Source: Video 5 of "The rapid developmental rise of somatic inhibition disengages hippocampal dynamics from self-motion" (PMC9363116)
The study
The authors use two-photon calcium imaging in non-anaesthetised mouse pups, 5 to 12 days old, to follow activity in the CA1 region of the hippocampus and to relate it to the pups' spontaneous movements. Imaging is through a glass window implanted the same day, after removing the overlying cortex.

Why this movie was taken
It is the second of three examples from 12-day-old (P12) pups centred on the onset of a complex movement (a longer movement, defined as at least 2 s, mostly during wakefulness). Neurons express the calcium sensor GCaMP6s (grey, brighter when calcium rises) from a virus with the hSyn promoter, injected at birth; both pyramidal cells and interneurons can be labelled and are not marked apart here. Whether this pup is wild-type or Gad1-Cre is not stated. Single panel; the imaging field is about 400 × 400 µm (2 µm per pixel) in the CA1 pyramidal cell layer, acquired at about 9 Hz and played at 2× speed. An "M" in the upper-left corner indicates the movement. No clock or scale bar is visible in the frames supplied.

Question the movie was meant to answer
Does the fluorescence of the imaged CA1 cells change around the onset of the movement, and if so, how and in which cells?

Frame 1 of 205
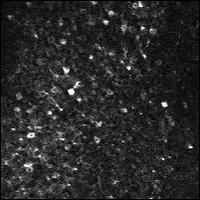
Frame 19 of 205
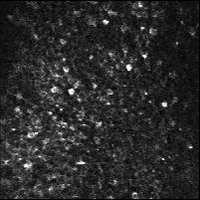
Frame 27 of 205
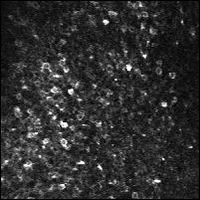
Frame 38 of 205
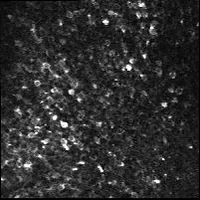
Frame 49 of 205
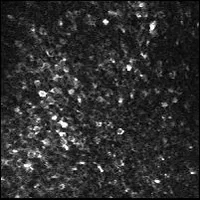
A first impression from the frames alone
Two separated cells are bright when the layer is quiet and dim when it is most active. Both somata are bright in frame 1, when the layer is dim. They fade to about a third by frames 65-70 as the layer nears its peak, return at about frame 76 (trio cell) and frame 88 (post-onset cell), and stay bright through the trough to the end. The fall and return make high expression alone an unlikely explanation. My inference is that they follow a movement or arousal state opposed to the rest of the population, for example as movement-activated interneurons or as pyramidal cells that escape inhibition. If so, the start of the record may be the tail of an earlier, unmarked state. The cells do not return together, and the trio cell starts before the mark, so they need not share one trigger. With two cells and one cycle, chance remains possible.

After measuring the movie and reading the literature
Two hippocampal cells light up as neighbours quieten
In a 12-day-old mouse pup, two particular hippocampal cells brightened around the start of a movement while most of the surrounding layer dimmed, and the same two cells did so again in a second movie of the same field; what kind of cells they are is not known.

What could not be tested comes first: there is no full session, no record of behaviour before frame 1, no structural channel and no cell type for these cells. Everything rests on two movements in one pup.

At 12 days most CA1 cells in this field dim after a long movement. The first reader saw two somata doing the reverse, and the pixels agree. After removing duplicated frames, the cells correlate at -0.87 and -0.91 with the rest of the layer, falling to 15-21% of their starting background-subtracted brightness before recovering around movement onset. They are the two most negative of 163 regions.

Video 6 proves to be the same field: zero shift, mean-image correlation 0.79, no shared frames. The same two cells, fixed in advance from Video 5, again oppose the layer (-0.85, -0.92) and rise within about a second of the mark. So 2 of 2 cells repeat in 2 of 2 movements. They are less exceptional in Video 6, where 20 of 166 regions are below -0.7. Twelve regions step up in both movies against 2.5 expected, though no permutation was run.

Several results limit the claim. Across 243 regions, opposition in one movie does not predict it in the other (rho 0.03), and eight strongly opposed regions are shared against 4.6 expected (p 0.06). Two of seven cells checked by hand rise in Video 6 only. The cells look bright for seconds after the mark, but display saturation is heavy and unsaturated edge pixels decline in one cell of each movie, so sustained firing is not shown. The early fade in Video 5 has the half-time of ordinary transients (2.3 s against 1.9-2.8 s) but is more linear than a simple decay. A focus shift is unlikely in Video 5 (0.82 against 0.83) and not excluded in Video 6 (0.72 against 0.81).

The paper already reports that interneurons rise and pyramidal cells fall after movement at this age, and that about a tenth of P12 cells are movement-associated. Its Fig 3B appears to show this very field: green spots align at one offset, 7.3 SD above background, with controls at most 3.5. Neither cell overlaps a tdTomato soma, but labelling is incomplete and the red spots could not be registered independently. The cells may be unlabelled interneurons or pyramidal cells.

The finding is real and repeats, and is mostly a single-cell view of a reported result. What is left as new is the repetition of two identified cells. The deposited session with its cell-type labels would settle what they are.

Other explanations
1. Chance: about 5%. For: few events, chosen as extremes, and in Video 6 37 of 243 ROIs are below -0.6, so two preselected cells would both pass in about 2% of draws (inference). Against: both repeat with onset timing.
2. Axial shift at movement: about 10%. For: it would repeat too; quiet-pixel structure in Video 6 falls from 0.81 before onset to 0.72 across it. Against: 0.82 across onset against 0.83 before it in Video 5; staggered rises, +0.1 to +3.8 s. Not excluded in Video 6.
3. A standing state opposed to layer activity: about 15%. For: r near -0.9 in both movies, and the early fall is closer to a line than to a simple decay. Against: opposition ranks do not repeat across ROIs. Movement onset and the layer's fall are confounded in both clips.
Identity, separately:
4. Interneurons without tdTomato: about 50%. For: the paper's P10-12 interneurons rise after movement; one movement-on ROI (126,98) is 2.6 px from a tdTomato soma. Against: neither named cell overlaps tdTomato.
5. Pyramidal cells escaping inhibition: about 40%. For: no tdTomato; ring-like when dim (trio). Against: very bright, filled when active, although saturation can do that.
6. Over-expressing or unhealthy cells: about 10%. Against: both fall and rise again.

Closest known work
PMC9363116 (opened; source) is nearest: same tissue, age and event; interneurons as a group rise while pyramidal cells fall, and about a tenth of P12 cells are movement-associated. Left as new: two identified cells doing it in 2 of 2 movements, and that neither overlaps tdTomato in Fig 3B.
PMC11501041 (opened, passages): adult CA1; interneurons and pyramidal cells both increase with locomotion, unlike the falling layer here.
PMC7486410 (not opened, abstract start only): early-born CA1 GABA hub cells, an untested possible identity.
PMC6850773 (not opened, abstract start only): adult CA1 SOM and PV interneurons in new environments.
PMC7438055 (not opened): DeepCINAC, the classifier behind the inferred interneurons.
Five searches in all; absence of a closer paper is limited to those.

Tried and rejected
Lateral drift: at most 0.2 px; duplicate frames removed. Neuropil contamination: opposition is stronger after subtraction. Video 6 as an overlapping excerpt: no shared frames. A general cell-by-cell opposition to the layer: rho 0.03. A persistent plateau: withdrawn as a claim, because unsaturated edge pixels decline, in Video 5 for the right cell and in Video 6 for the trio cell (66 at frame 90 to 39 at frame 120) although the right cell's hold at 53-55. Repeat of suppressed cells: 11 shared of 41 and 46, near the 7.8 expected by chance (expectation by arithmetic). Red-channel registration: came out against an independent check; tdTomato spots score -0.73 at the green offset, no better than the mean (-0.06, SD 3.57), and best elsewhere, so the overlap test rests on the green alignment and on two other ROIs within 0.6 and 2.6 px of red somata. Two ROIs, including the trio cell, have a red soma 8-10 px directly above; a local red-green offset cannot be ruled out.

